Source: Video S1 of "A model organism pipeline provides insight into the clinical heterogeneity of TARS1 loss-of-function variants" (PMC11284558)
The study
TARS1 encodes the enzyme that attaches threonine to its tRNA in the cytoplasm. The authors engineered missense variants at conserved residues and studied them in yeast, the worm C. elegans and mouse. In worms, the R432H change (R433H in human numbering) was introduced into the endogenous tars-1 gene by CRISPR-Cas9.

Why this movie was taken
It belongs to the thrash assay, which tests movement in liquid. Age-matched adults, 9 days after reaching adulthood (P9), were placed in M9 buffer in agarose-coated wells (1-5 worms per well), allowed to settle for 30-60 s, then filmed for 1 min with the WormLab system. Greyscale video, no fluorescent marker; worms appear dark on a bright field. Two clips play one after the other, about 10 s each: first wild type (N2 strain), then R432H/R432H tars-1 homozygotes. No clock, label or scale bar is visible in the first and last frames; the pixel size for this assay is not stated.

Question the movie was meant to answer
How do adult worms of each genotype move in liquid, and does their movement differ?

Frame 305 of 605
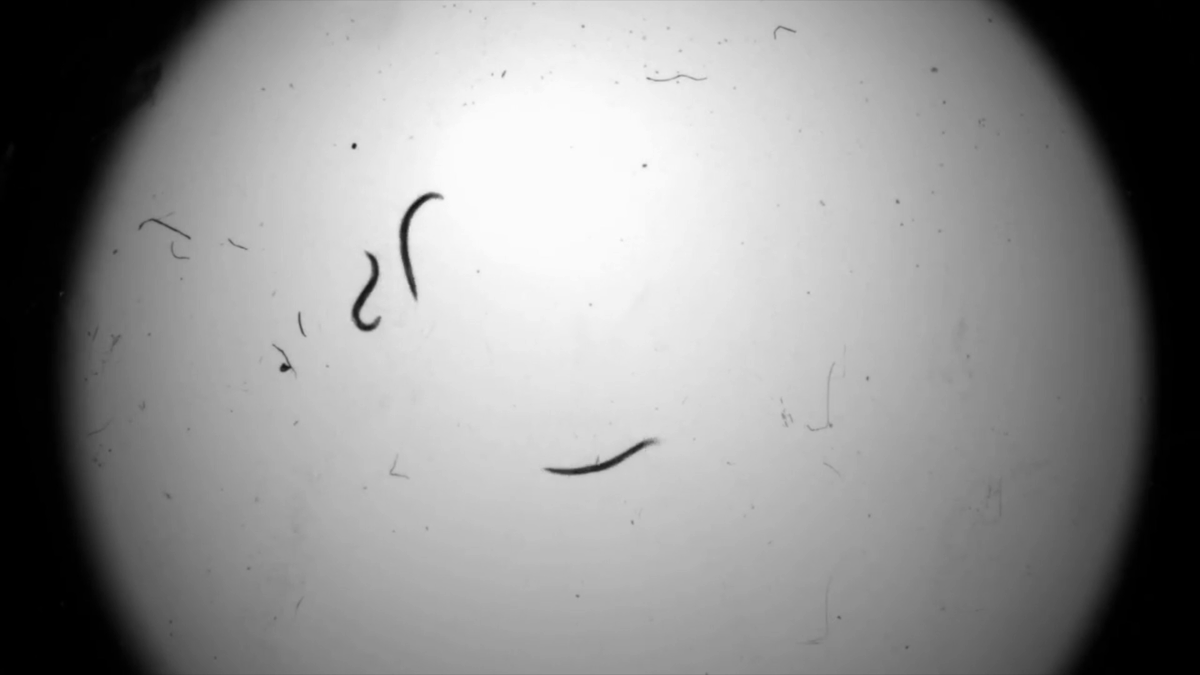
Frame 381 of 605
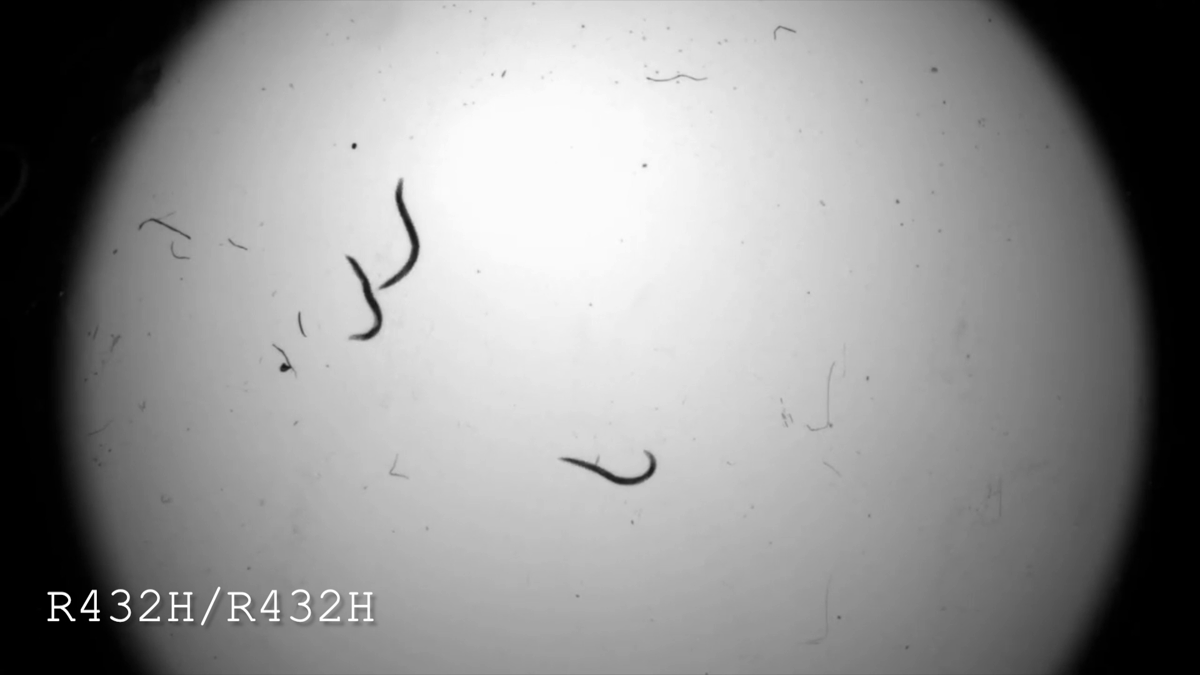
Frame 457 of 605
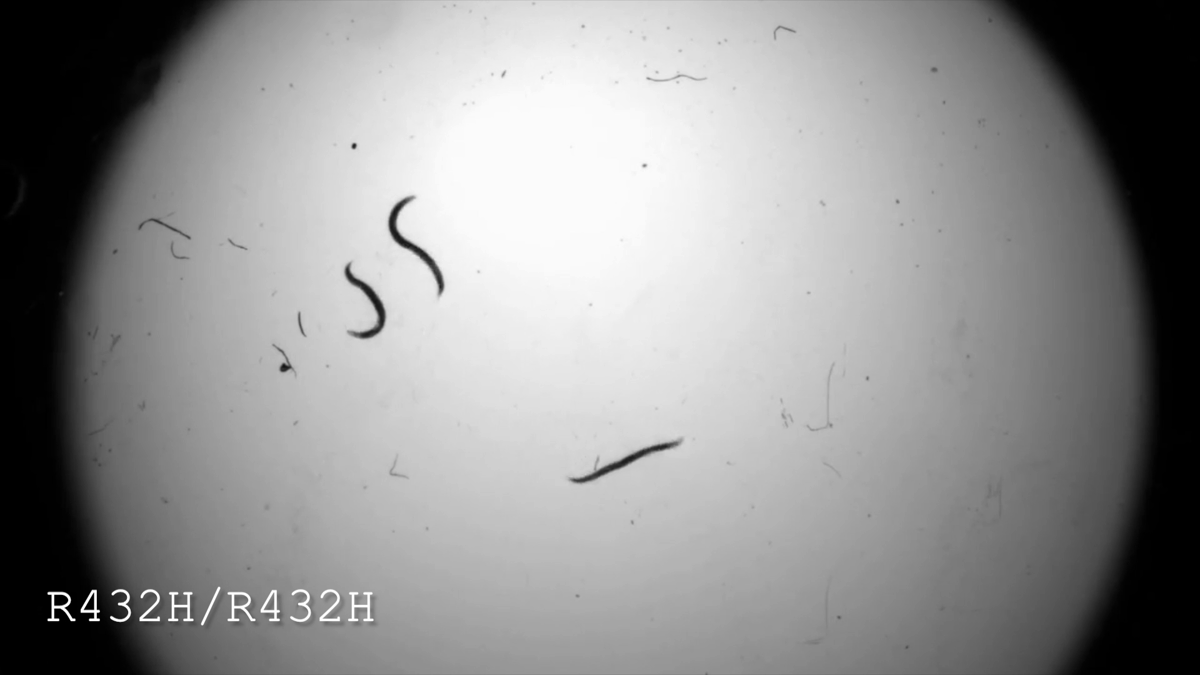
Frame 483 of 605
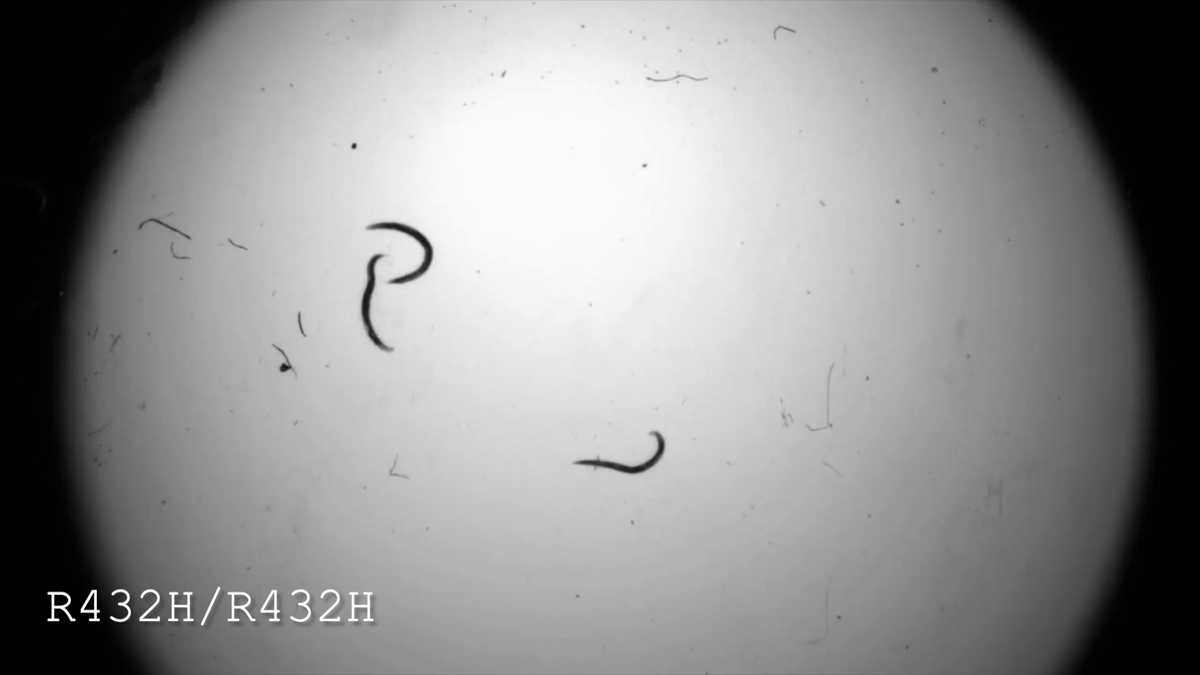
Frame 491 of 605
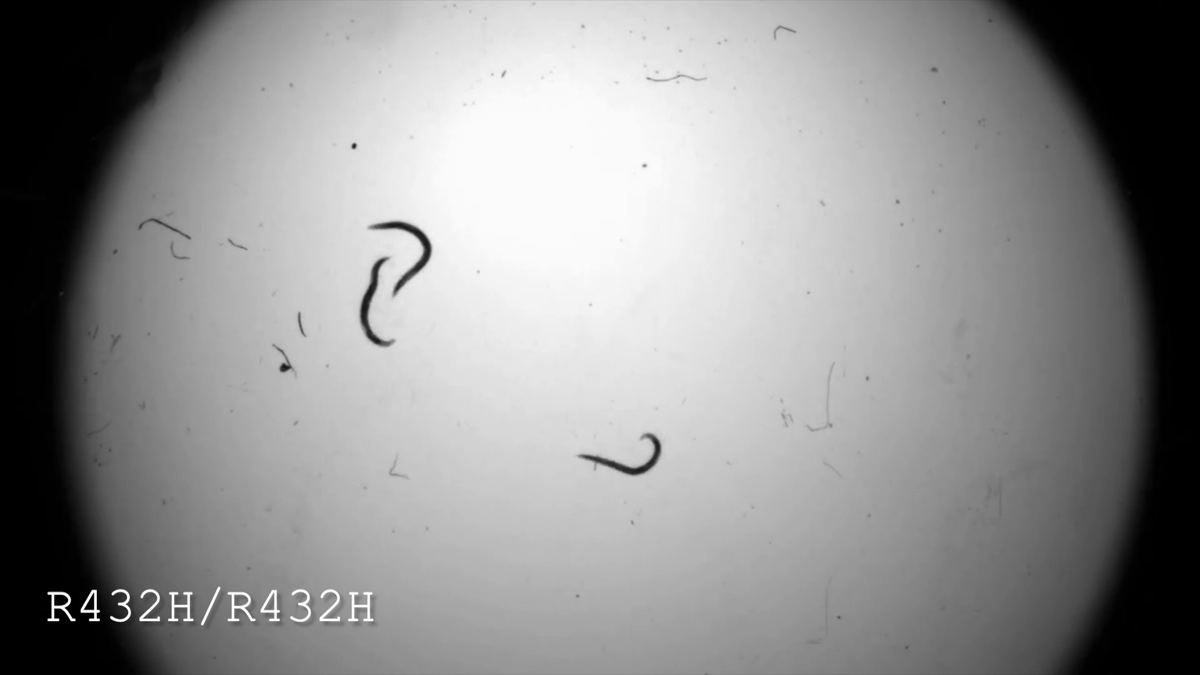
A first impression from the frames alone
Bending depth is preserved or increased while side-switching is several-fold slower. Seen: the mutants form hooks, C-shapes and closed rings, at least as deep as wild-type strokes. The notes put their reversals at about 20-45 frames or more, against 8-10 in steadily swimming wild type. Known: swimming rhythm depends on motor circuits, cross-inhibition and stretch feedback, and depth also depends on muscle shortening. Inference: a general shortage of contractile protein should make bends shallow as well as slow. Deep, slow bends point instead to rhythm generation, cross-inhibition or slow relaxation. Early ageing, or slow movement simply allowing deeper bends, remains possible.

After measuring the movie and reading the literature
Slow tars-1 mutant worms still bend deeply
In one clip, all three worms with a weakened threonine-tRNA enzyme bent from side to side more slowly in liquid than four normal worms but more deeply than three of them; the fourth normal worm bent just as deeply in its own longer strokes, and slow, curled swimming is already known from ageing worms.

What cannot be tested comes first: there is one clip per genotype, no wild-type worm swims as slowly as the mutants, and nothing here separates nerve from muscle.

The first reader saw that R432H tars-1 homozygotes swim slowly but bend deeply. Midline tracking confirms it. The front of the body stays on one side for a median of 44, 68 and 21 frames in the three mutants, against 8-11 in the four wild-type worms. Strong bends reach 7.9-9.4 (curvature times body length) in 3 of 3 mutants and 4.6-5.3 in 3 of 4 wild-type worms. The fourth wild-type worm reaches 9.4. It is unsteady, and about 30% of its frames are deeply bent, against 34-57% in mutants.

That worm decides the interpretation. Depth rises with stroke duration in 3 of 4 wild-type worms and weakly or not at all in the other. For strokes of 13-32 frames, its bends are deeper than the mutants' (anterior medians 8.4 and 9.3 against 3.1-6.1). Mutants therefore become deep by bending for longer, not by bending more in the same time. The comparison uses one wild-type and two mutant worms and few strokes, and the wild-type strokes could be turns.

The inference that deep bends argue against too little contractile protein is only partly right. They exclude gross inability to shorten. But curvature changes about three times more slowly in mutants, and slow bending in water needs little force (inference), so weak or slow muscle stays open. Slow relaxation does poorly: in 3 of 3 mutants bends release faster than they build, although individual strokes vary and numbers are small. Late switching from a circuit fault is possible and untested.

The mutants also differ. Worm 2 bends mostly to one side, and worm 1 has a nearly fixed region towards the rear. They barely travel, lie among debris, and two touch, so contact may contribute.

The paper plots fewer turns and waves in adults (Fig. 2D,E) and a milder L4 defect (Fig. S2). Only those two parameters were analysed. The clip probably exaggerates the difference in speed.

The nearest published result is CeleST (PMC4102393): ageing wild-type worms make fewer waves, curl more, are more asymmetric and stretch modestly more. The L4 defect means age alone does not explain these mutants. What is left as new is small: three tars-1 homozygotes show a known pattern that the paper did not plot. Measuring depth at matched stroke duration in the full recordings (n=28 each) would settle it.

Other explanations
1. Slow muscle relaxation. Predicts unbending slower than bending; found the reverse. Rise/fall medians, frames: anterior 22/16, 29/14, 15/10; mid 24/12, 48/19, 16/7; WT ratios 1.0-1.5, coarse because sampled every 2 frames. Mutant strokes per value n=2-6; one stroke of worm 0 went the other way (16 up, 20 down) and some were equal or nearly so. Disfavoured, about 0.05.
2. Fault in rhythm, switching threshold or cross-inhibition that adds depth of its own. For: late switching in 3 of 3, side bias in worm 2 (milder in worm 0, none in worm 1); relaxation-oscillator model PMC8560089. Against: not deeper than WT worm 1 at matched duration. No neural data. About 0.15.
3. Weak or slow muscle. For: bending rate about 3-fold lower, shallower than WT worm 1 at matched duration. Deep bends exclude only gross inability to shorten, since slow bending in water meets little drag (inference). It may be the cause of the slowness in the best explanation; the movie cannot tell it from slow neural drive.
4. Load, contact or crawl-like gait. For: net displacement 13-36 px against 86-206 px in WT, debris, two worms touching. Against: sign changes along the body in 2 of 3 mutants (0.66, 0.74) are within WT (0.43-0.76); worm 1 (1.89) could fit. About 0.15.
5. Clip choice. 3 of 4 WT (172-215 turns/min) exceed the plotted mean of about 153 and 3 of 3 mutants (18-60) are below their mean of about 80 (turn definitions differ). Contrast in speed probably exaggerated.

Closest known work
Nearest: PMC4102393 (opened), CeleST. In ageing wild-type swimmers wave initiation falls, curling and asymmetry rise, stretch rises modestly. Same combination; cause there is age. Left as new: only that three P9 R432H tars-1 homozygotes show it.
PMC8560089 (opened): bending slower than straightening; higher viscosity lowers frequency and raises curvature. No synthetase mutant.
PMC4277086 (opened): lower frequency with higher curvature as load rises; discusses muscle force falling with shortening speed.
PMC12761148 (abstract opened): ageing worms slower and more curved, attributed to excitatory/inhibitory imbalance.
PMC10163325 (opened): neuronal TDP-43, reduced thrashing with coiling.
PMC9593246 (opened): tars-1 RNAi shortens lifespan; no swimming data in the passages read.
PMC11284558 (source, opened).
Search 34 returned no later paper on tars-1 worm movement.

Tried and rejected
Extra depth at matched stroke duration: not found, mutants shallower than WT worm 1. Slow relaxation: release faster than build-up in 3 of 3. Sampling loss of WT peaks: about 3%. Pixel-size difference: removed by kL. Frozen frames: none; only cut at 303/305. Flicker at 483-491: 2 grey levels. Shorter crawl-like wave in all mutants: absent in 2 of 3. My earlier wording "about twice as deep" was too strong: it holds, at 1.5-2 times, against 3 of 4 WT only. PMC5385602: passages read gave no matching curl result.

